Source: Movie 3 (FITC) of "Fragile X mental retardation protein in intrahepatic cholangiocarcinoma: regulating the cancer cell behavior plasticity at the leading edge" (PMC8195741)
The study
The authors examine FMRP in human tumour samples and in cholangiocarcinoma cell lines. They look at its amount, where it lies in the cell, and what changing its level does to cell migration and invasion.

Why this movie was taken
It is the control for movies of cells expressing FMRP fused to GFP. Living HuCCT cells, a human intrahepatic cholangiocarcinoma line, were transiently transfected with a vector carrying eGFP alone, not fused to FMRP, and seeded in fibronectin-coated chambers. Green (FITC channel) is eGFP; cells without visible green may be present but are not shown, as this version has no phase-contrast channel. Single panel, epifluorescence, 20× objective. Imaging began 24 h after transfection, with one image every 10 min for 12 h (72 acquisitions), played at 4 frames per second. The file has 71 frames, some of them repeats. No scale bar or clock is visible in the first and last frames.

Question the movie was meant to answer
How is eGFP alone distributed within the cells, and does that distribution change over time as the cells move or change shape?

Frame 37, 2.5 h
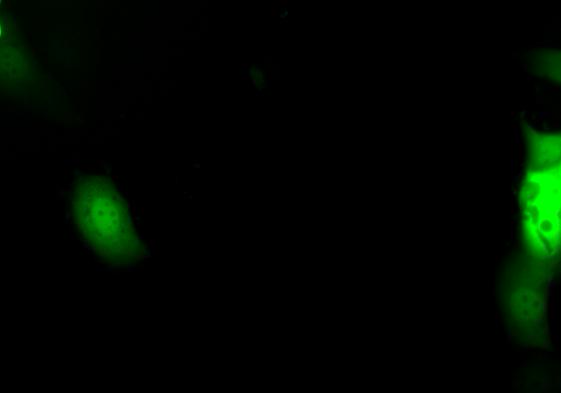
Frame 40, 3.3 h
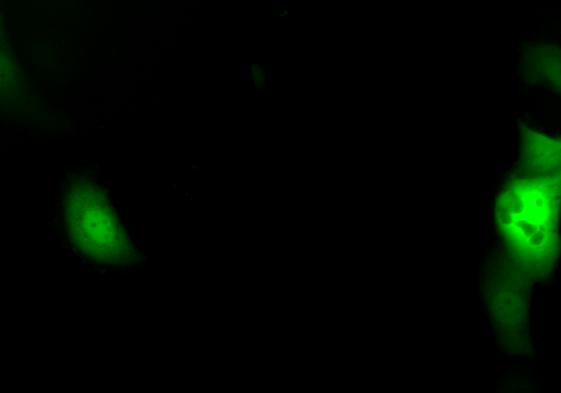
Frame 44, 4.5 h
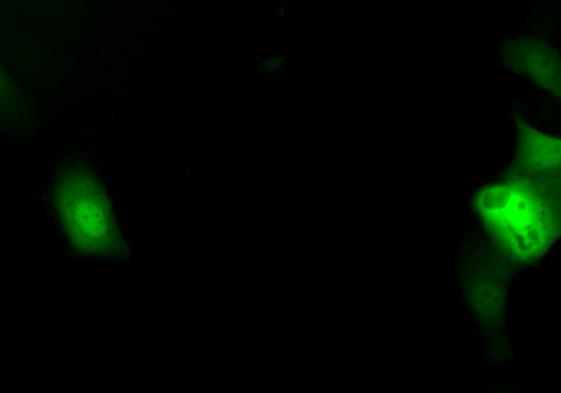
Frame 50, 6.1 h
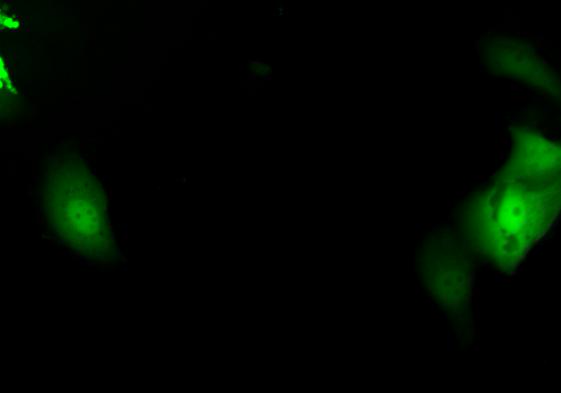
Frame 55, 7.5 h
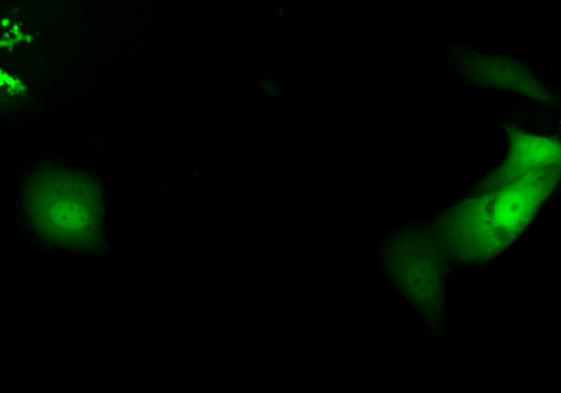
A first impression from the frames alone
A large front vacuole collapses as the cell lays down a broad thin margin. Frames: one large eGFP-excluding space fills a beak-like front at 4.2-4.5 h and is still rounded at 5.3-5.6 h. By 6.1 h only a narrow gap beside the nucleus remains, and a dim, broad margin extends beyond the former beak. The earlier notes place the vacuole loss and the flattening of the phase-contrast dome in the same image step. Inference: vacuole discharge or deflation may release volume and membrane for spreading. Alternatively, spreading simply flattens the vacuole. Another possibility is that these are intracellular apical lumina of a bile-duct-type cell, which would open to the surface rather than shrink by endosomal processing. The background does not mention vacuoles.

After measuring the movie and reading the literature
Large vacuole collapses as cancer cell flattens
In one bile-duct cancer cell a large bubble at the front flattened into a slit within about half an hour, just as the front began to stretch out, but a second bubble-filled cell in another movie spread while keeping its bubbles.

What is missing comes first: there is no z-stack, no image faster than 10 min, no fluid dye and no compartment marker. Whether vacuole loss causes spreading, or spreading squeezes the vacuole, is therefore untested. The coupling was seen in 1 of 2 vacuole-bearing spreading cells.

A strongly eGFP-expressing HuCCT cell at a sheet margin carries several eGFP-poor spaces, the largest at its front. That space is rounded in frames 38-48, deformed at 49, and a slit beside the nucleus by 50-51. In the phase channel of the same acquisition a raised dome over it goes too: contrast falls from 176 (frame 46) through 156, 123 and 80 to 73 (frame 50) and stays low. The loss takes about 20-30 min. At the published 10 min per image it lies near 7.0-8.2 h, later than the reader's clock says.

Measured from the nucleolus, the front reaches 49-52 px west in frames 44-47, 56-58 px in frames 48-51 and 65-68 px in frames 52-55. Extension thus starts in the same image step as dome loss, as the first reader said. My first draft claimed spreading came earlier; that advance was the whole cell moving. Some measurements cut the other way. The edge itself does not speed up at collapse. Extension is small on the vacuole's own side (47 to 51-53 px, and back). The front had already reached 53-54 px at frames 42-43. The thick bright front retreats from 56 to 43 px.

The vacuole's outline shrinks roughly from 600-720 to 184 px2, with failures at two frames. Because dome relief and outline both fall, some volume was probably lost; this is inference.

A comparison cell argues against a general need for collapse. In Movie 1 a bright, vacuole-laden FMRP-GFP cell spreads sharply in frames 32-36 while its large vacuoles remain plain through frame 44. Movie 2 showed no such event in the frames sampled. The dim neighbour in Movie 3 migrates without a visible giant vacuole, though it is not a matched control.

The best reading is that flattening and vacuole loss happened together in one cell, with cause undecided. Giant vacuoles are already known to break up as MCF-10A cells return to adherent form (PMC11542918). The source paper says only that control GFP is diffuse; Fig. 3 shows Movie 1, and the eGFP stills in Supplementary Fig. 5b show no such event. It is a modest, single-cell example of a known kind.

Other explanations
1) Discharge/deflation first, releasing volume and membrane for spreading: about 15%. For: same-step coincidence, fast dome loss, larger extension after collapse (frames 52-55). Against: edge does not speed up at collapse; little extension toward the vacuole side (165 deg); Movie 1 cell spreads with vacuoles kept; no opening seen. 
2) Pure flattening at constant vacuole volume: about 12%. For: thick front retreats simultaneously. Against: outline shrinks and narrows instead of widening; not excluded without z. 
3) Intracellular apical lumen opening to surface or junction: about 8%. For: duct-type cell, slit near a neighbour. Against: no marker; several irregular vacuoles persist. 
4) Fold, bleb or space under/over the cell rather than a vacuole: about 7%. Inside signal is expected from out-of-focus cytoplasm and does not decide. 
5) Imaging artefact (saturation, focus, splice): about 3%. Phase shows the change independently.

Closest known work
PMC11542918 (opened at passages), nearest: MCF-10A cells with a giant vacuole (after detachment and latrunculin B) adhere, the vacuole gradually breaks into smaller ones, and these are eliminated as normal adherent morphology returns (Fig. 5J). Same: giant vacuole lost together with adherent flattening. Different: drug-made, breast cells, gradual and complete; here HuCCT, about 20-30 min, with a persisting slit. What is left as new is only the cell type, the untreated (transfected) setting and the speed in one cell. 
PMC13547361 (opened at passages): MDCK vacuolar apical compartments disappear by exocytosis at nascent contacts; different trigger, markers and outcome. 
PMC6023832 (abstract only): pancreatic acinar endocytic vacuoles rupture or exocytose. PMC8261248, PMC4329815, PMC5342458 (abstracts only): vacuolisation and volume. HuCCT1 vacuolisation search: no direct match.

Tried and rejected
My first-draft conclusion that spreading preceded collapse, drawn from fixed-line edges, was rejected after correction for nucleus movement. My first-draft statement that no comparable vacuolated cell exists elsewhere was rejected after closer viewing of Movie 1. Hole filling and closing thresholds missed or fragmented the intact vacuole; not used. Watershed is approximate and fails at frames 50 and 52. Phase edge at 180-190 deg runs into the neighbour; not used. Total eGFP as volume not attempted (saturation). Splice/repeated frames rejected.

